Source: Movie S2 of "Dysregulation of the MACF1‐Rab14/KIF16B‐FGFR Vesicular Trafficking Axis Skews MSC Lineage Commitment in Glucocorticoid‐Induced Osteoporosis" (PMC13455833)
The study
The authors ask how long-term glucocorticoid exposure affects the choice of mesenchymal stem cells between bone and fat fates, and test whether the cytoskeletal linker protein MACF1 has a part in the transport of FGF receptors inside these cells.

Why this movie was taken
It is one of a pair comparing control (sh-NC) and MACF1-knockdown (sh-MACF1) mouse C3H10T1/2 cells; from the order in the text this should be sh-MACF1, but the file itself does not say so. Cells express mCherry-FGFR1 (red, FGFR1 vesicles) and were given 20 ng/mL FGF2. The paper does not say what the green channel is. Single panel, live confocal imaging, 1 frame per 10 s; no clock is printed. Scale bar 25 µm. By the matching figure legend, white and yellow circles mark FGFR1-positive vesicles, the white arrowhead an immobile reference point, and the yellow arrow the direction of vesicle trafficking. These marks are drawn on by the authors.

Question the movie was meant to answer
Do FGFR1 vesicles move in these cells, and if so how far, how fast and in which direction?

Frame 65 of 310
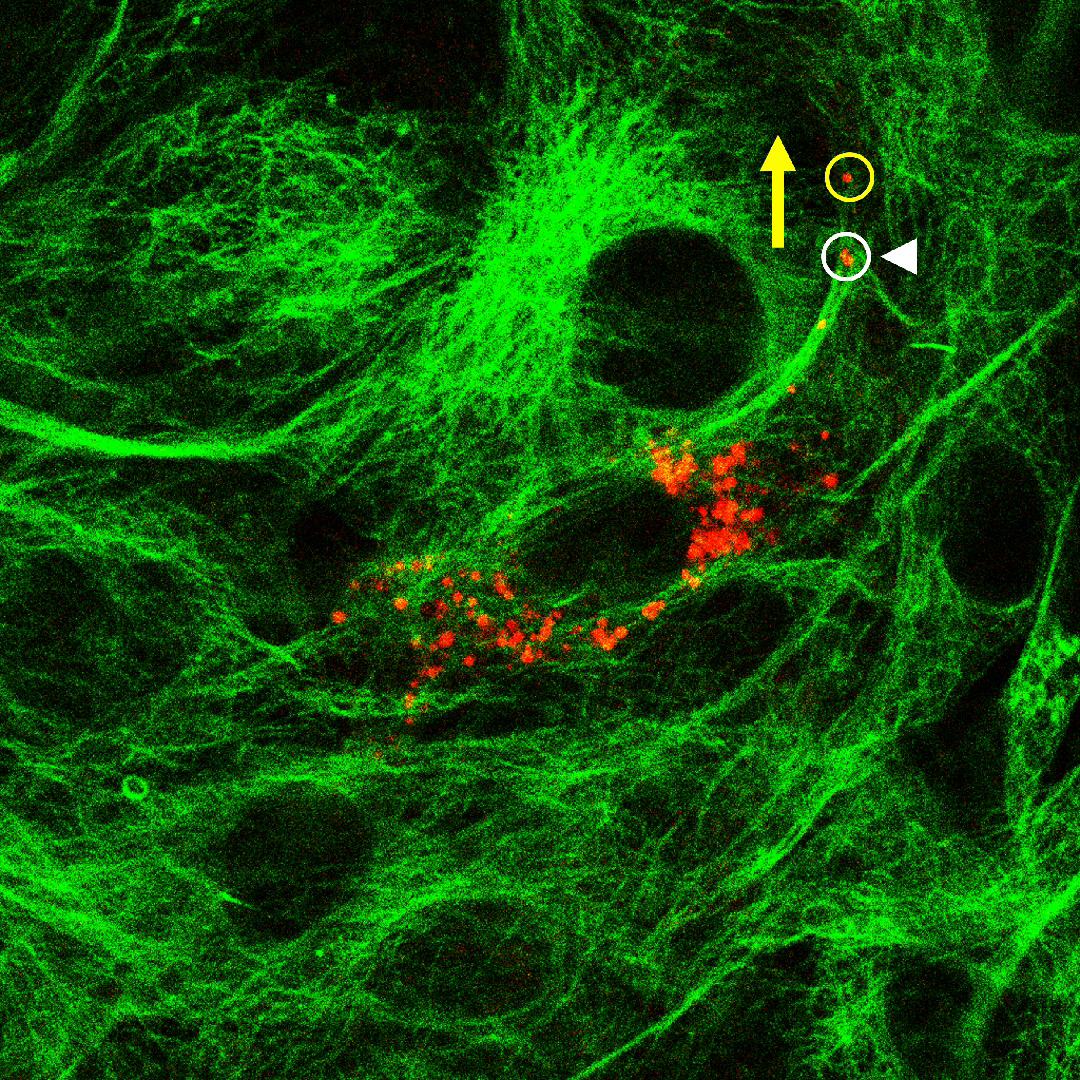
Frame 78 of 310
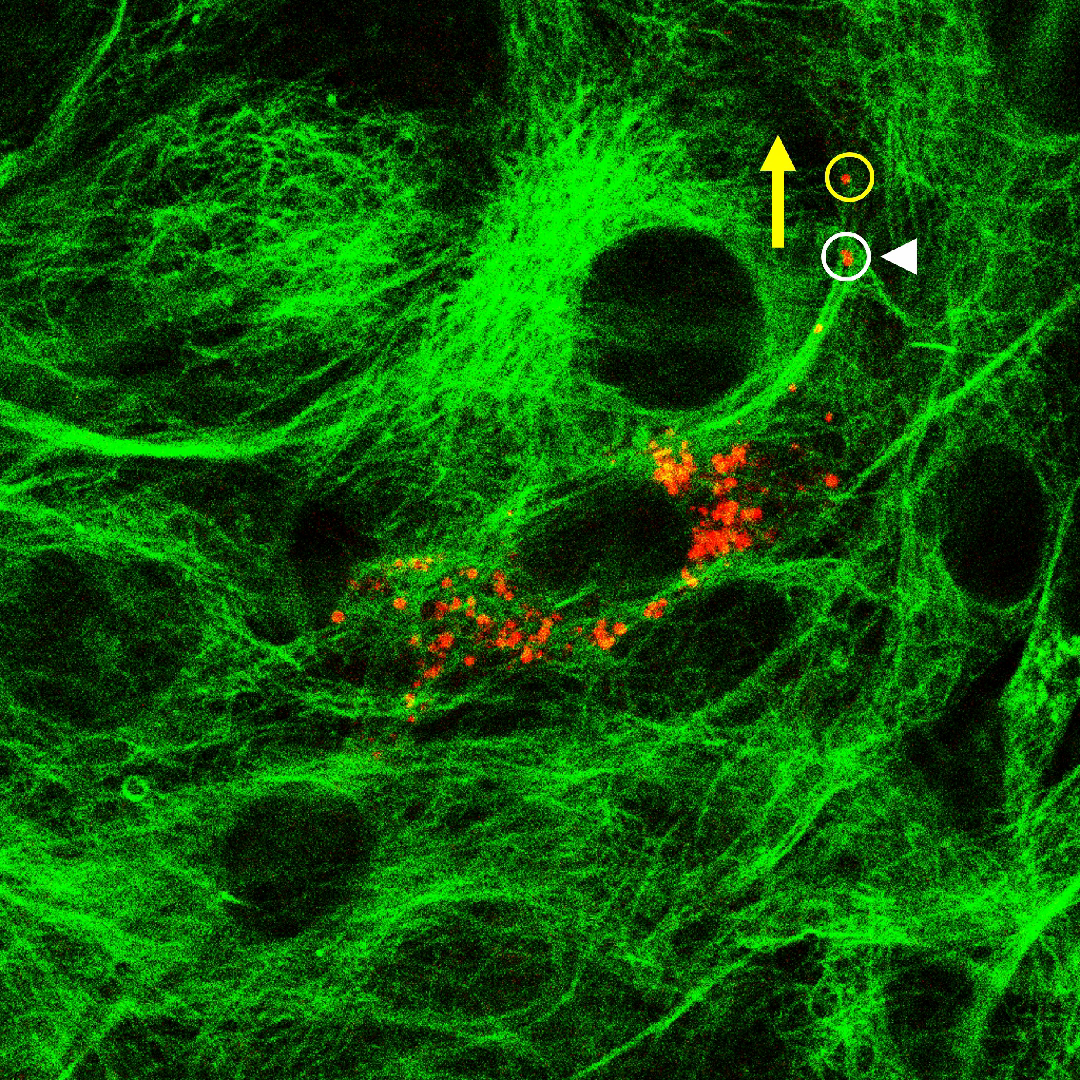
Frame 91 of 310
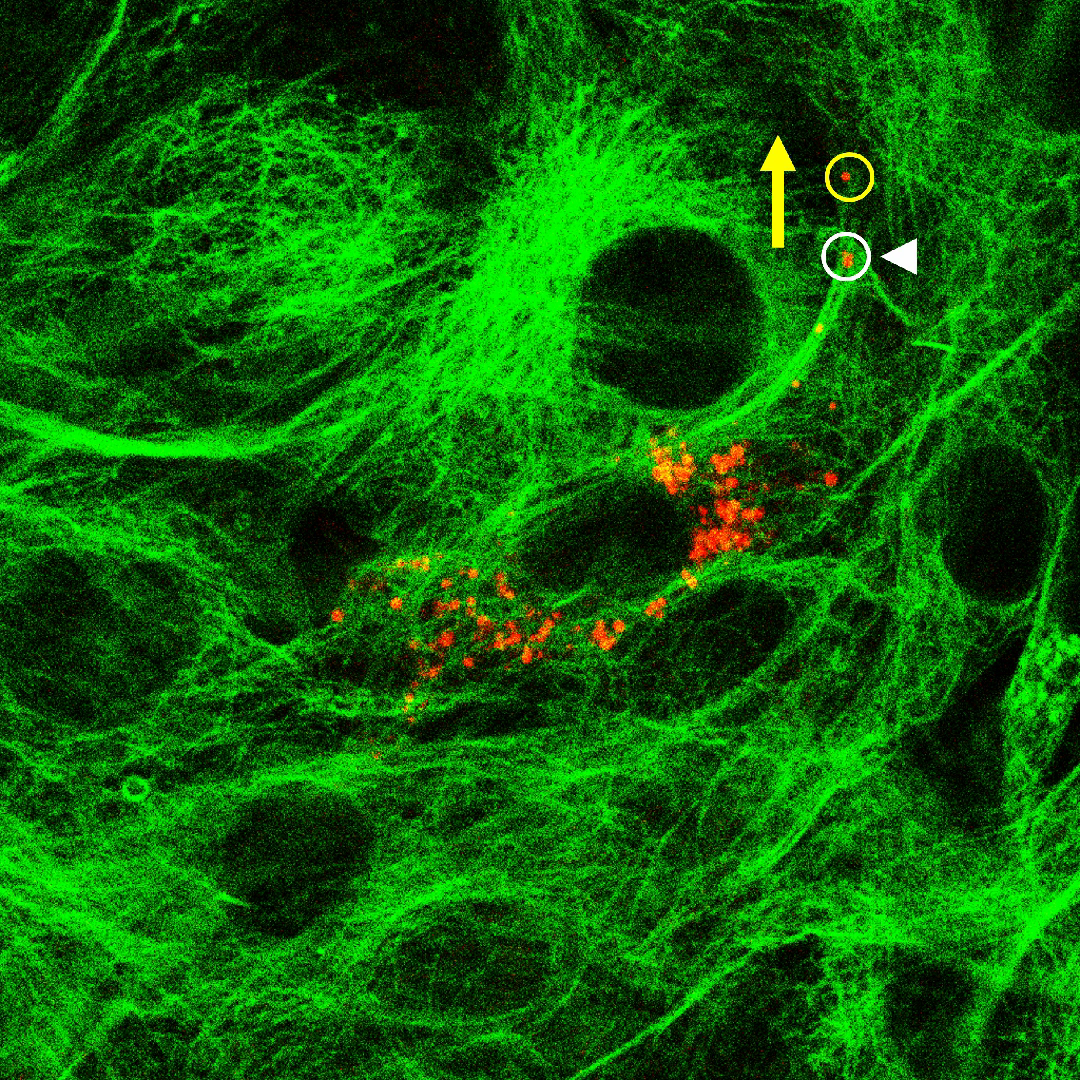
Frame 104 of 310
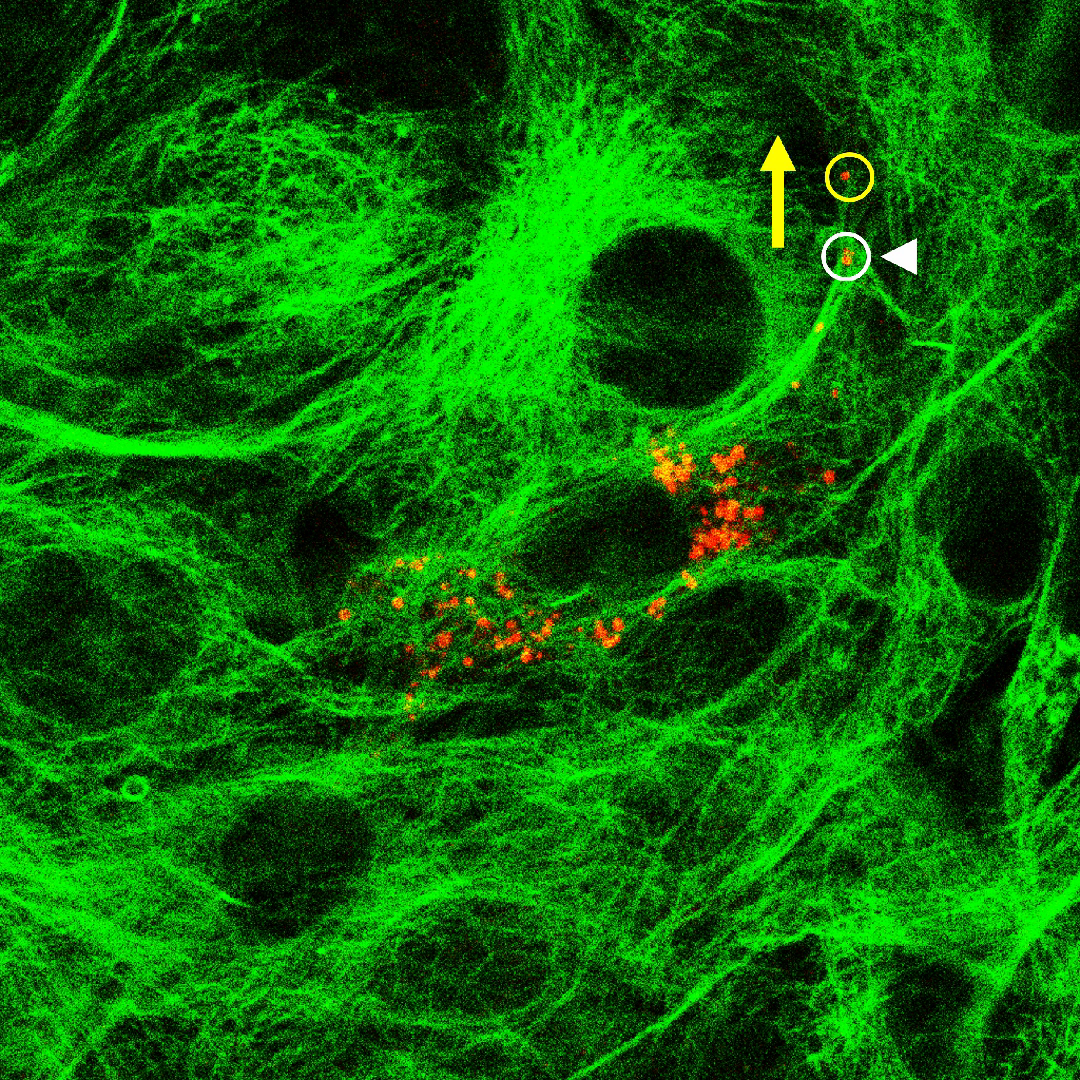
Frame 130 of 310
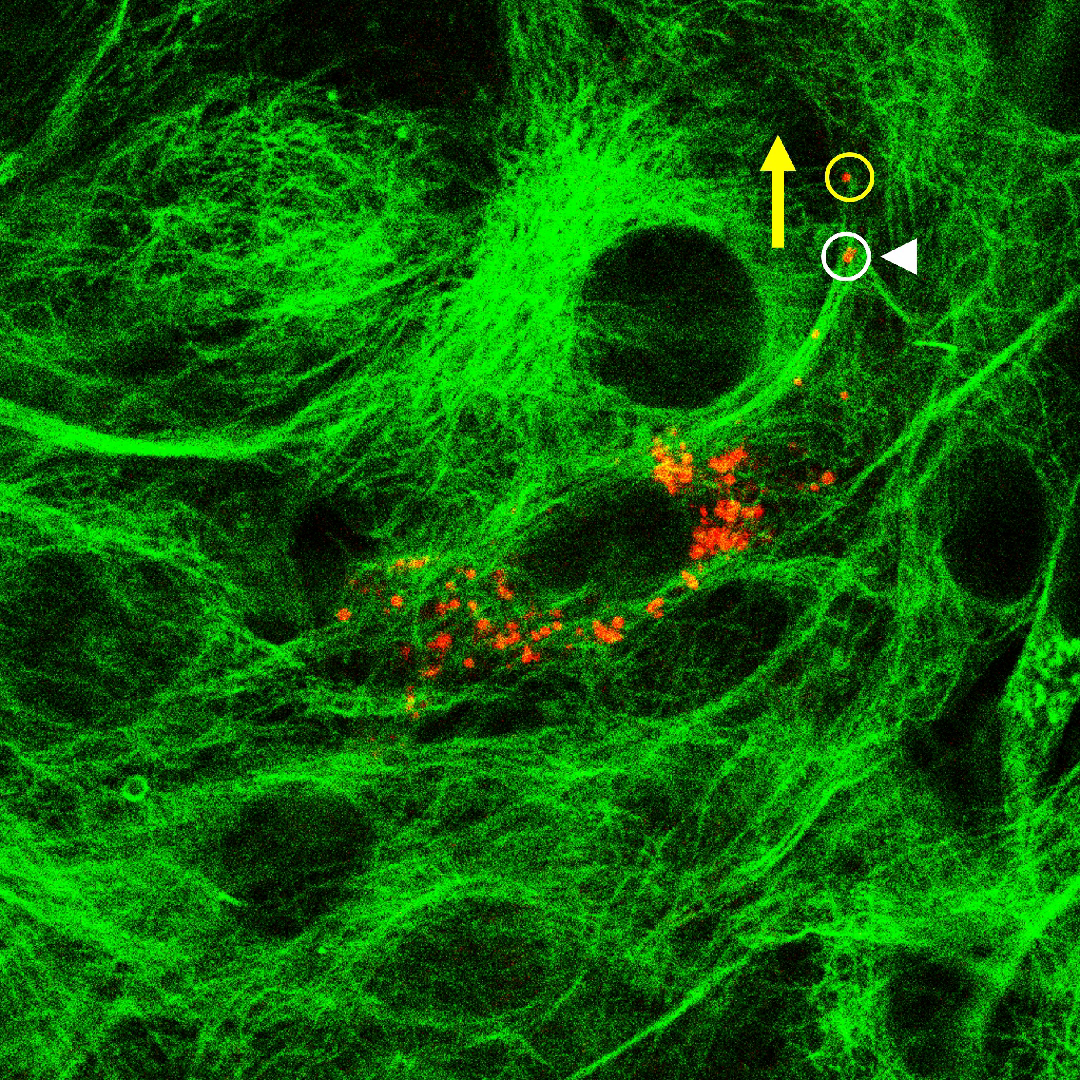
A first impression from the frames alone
The most mobile FGFR1 vesicle makes an open loop and does not retrace its path. Frames: this vesicle leaves the pool, turns sideways at about 118-130, runs toward the straight bundle until 156, then returns by a lower path. Read roughly from the close-ups, the outbound and return paths are about 2 µm apart where they pass the same point. The earlier notes called this a reversal. Known: opposing motors on one stationary filament would bring a cargo back along the same line. Inference: the return by another path suggests the vesicle changed filament at crossings, or that its track moved sideways by micrometres. Fine arcs fanning across this region are possible crossing tracks, but no single track is resolved.

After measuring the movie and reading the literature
One receptor vesicle returns along a different path
In one cell, one vesicle carrying a growth-factor receptor travelled about 5 µm out, turned sideways and came partway back along a line up to 1.8 µm from its outward one, so shuttling on one fixed straight track does not explain its path, but the tracks it used could not be seen.

The movie shows a cell with red FGFR1 vesicles packed near the nuclei and a green fibrous meshwork. One vesicle in open cytoplasm is far more mobile than the rest, and the first reader said it returns by a different path.

That holds for this 1 vesicle. The file has only 17 distinct images. Their green pattern gives one sequence, in which the opening still belongs at the end, the apparent hold at 156-195 is a display freeze, and the real gap lies at 195-208. The vesicle runs up from 65 to 117, turns sharply, runs right to 156, then comes back down and left, ending 1.9 µm from its position at 65. It travels 12.3 µm and reaches 5.3 µm away. Return points lie 0.8-1.8 µm from the outward line, and drift correction does not change this. Five of seven exceed the worst displacement of a near-stationary vesicle, 0.95 µm; the first and last do not. No bright red neighbour comes close after 78, so a swap is unlikely. Departure from the pool before 65 is not secure.

It does not repeat. Of seven other tracks reaching 2 µm, one here and six in the S3 and S4 files, none came back by more than 0.25 µm. The linker drops fast and crowded vesicles, so rarity is approximate. Movie S1, the natural control, is unusable: its stills are not in a consistent order.

The filament interpretation is only partly supported, and the one direct test went against it. Green signal along the three legs is no brighter than along random placements of the same shapes, although the test detects a visible strand. Whether turns fall on crossings cannot be tested at one still per 10 s with unresolved tracks. What is seen is that the vesicle did not retrace one stationary line. That it changed filaments is inference, at about 60%. The mesh as a whole moved only about 0.3 µm, but a single swinging filament would have been missed. The passages read do not name the green label, and playback direction is unknown, so 'out' and 'back' could be swapped.

The paper's text calls such vesicles largely static and mentions no loop; its figures were not available, so drawn trajectories remain unseen. Reversals by vesicles with dynein and KIF16B are known in vitro, and track switching at crossings is established knowledge. This is one ordinary-looking case: a reminder that low net transport can include circling, but one vesicle cannot establish that.

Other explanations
(a) One filament sweeping sideways with its cargo: about 22%. For: fine strands change between stills; cargo moving with moving microtubules has been proposed (PMC13015778, abstract only). Against: mesh drift is only about 0.3 µm, but a single filament moving within the mesh would be missed, so this is not excluded. (b) Detached, or carried by flow or another organelle: about 12%. For: slow late steps of 0.2-0.8 µm, and no green enrichment on the legs. Against: straight early and sideways legs with mostly 1.0-1.7 µm steps (one step 0.5). (c) A single fixed but sharply bent filament followed one way round: not separable from track use in general and counted within the best explanation; the refuted case is only retracing of one line. (d) Two vesicles swapped: about 5%. Against: no neighbour and steady brightness; for: the 2-3 interval gap at 195-208. (e) Drift or reshuffled stills: about 1%, against: checks. Playback direction is open, so out and back may be interchanged; the shape is unaffected.

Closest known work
Nearest opened: PMC10662051. Vesicles carrying dynein and KIF16B, this paper's kinesin, show runs, pauses and reversals in vitro without regulators. Same: reversal, and the motor proposed here. Differs: purified system; no return by another path in the passages read. PMC12937800 (opened): run-and-pause tracking of vesicles and endosomes in cells by turning angle; it cites Balint et al. 2013 PNAS on cargo at microtubule intersections, closest by title, not found in my search and not read. PMC13015778: abstract only, cargo moving with microtubules. Track switching at crossings is established knowledge, not tested here. Left as new: only that one FGFR1 vesicle does this in this cell; no such FGFR report came up in one search.

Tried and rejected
Drift as the cause (three region corrections, same separation). Frame shuffling within this movie (one-dimensional order; only the opening image is out of place). Identity swap. Locating the track in averaged green: null, with a working positive control. Red-to-orange colour change as filament landing: a stationary spot also turns yellow and green gain varies, so not used. Bleaching to set playback direction: no monotonic trend. Repeats in S3 and S4: none.

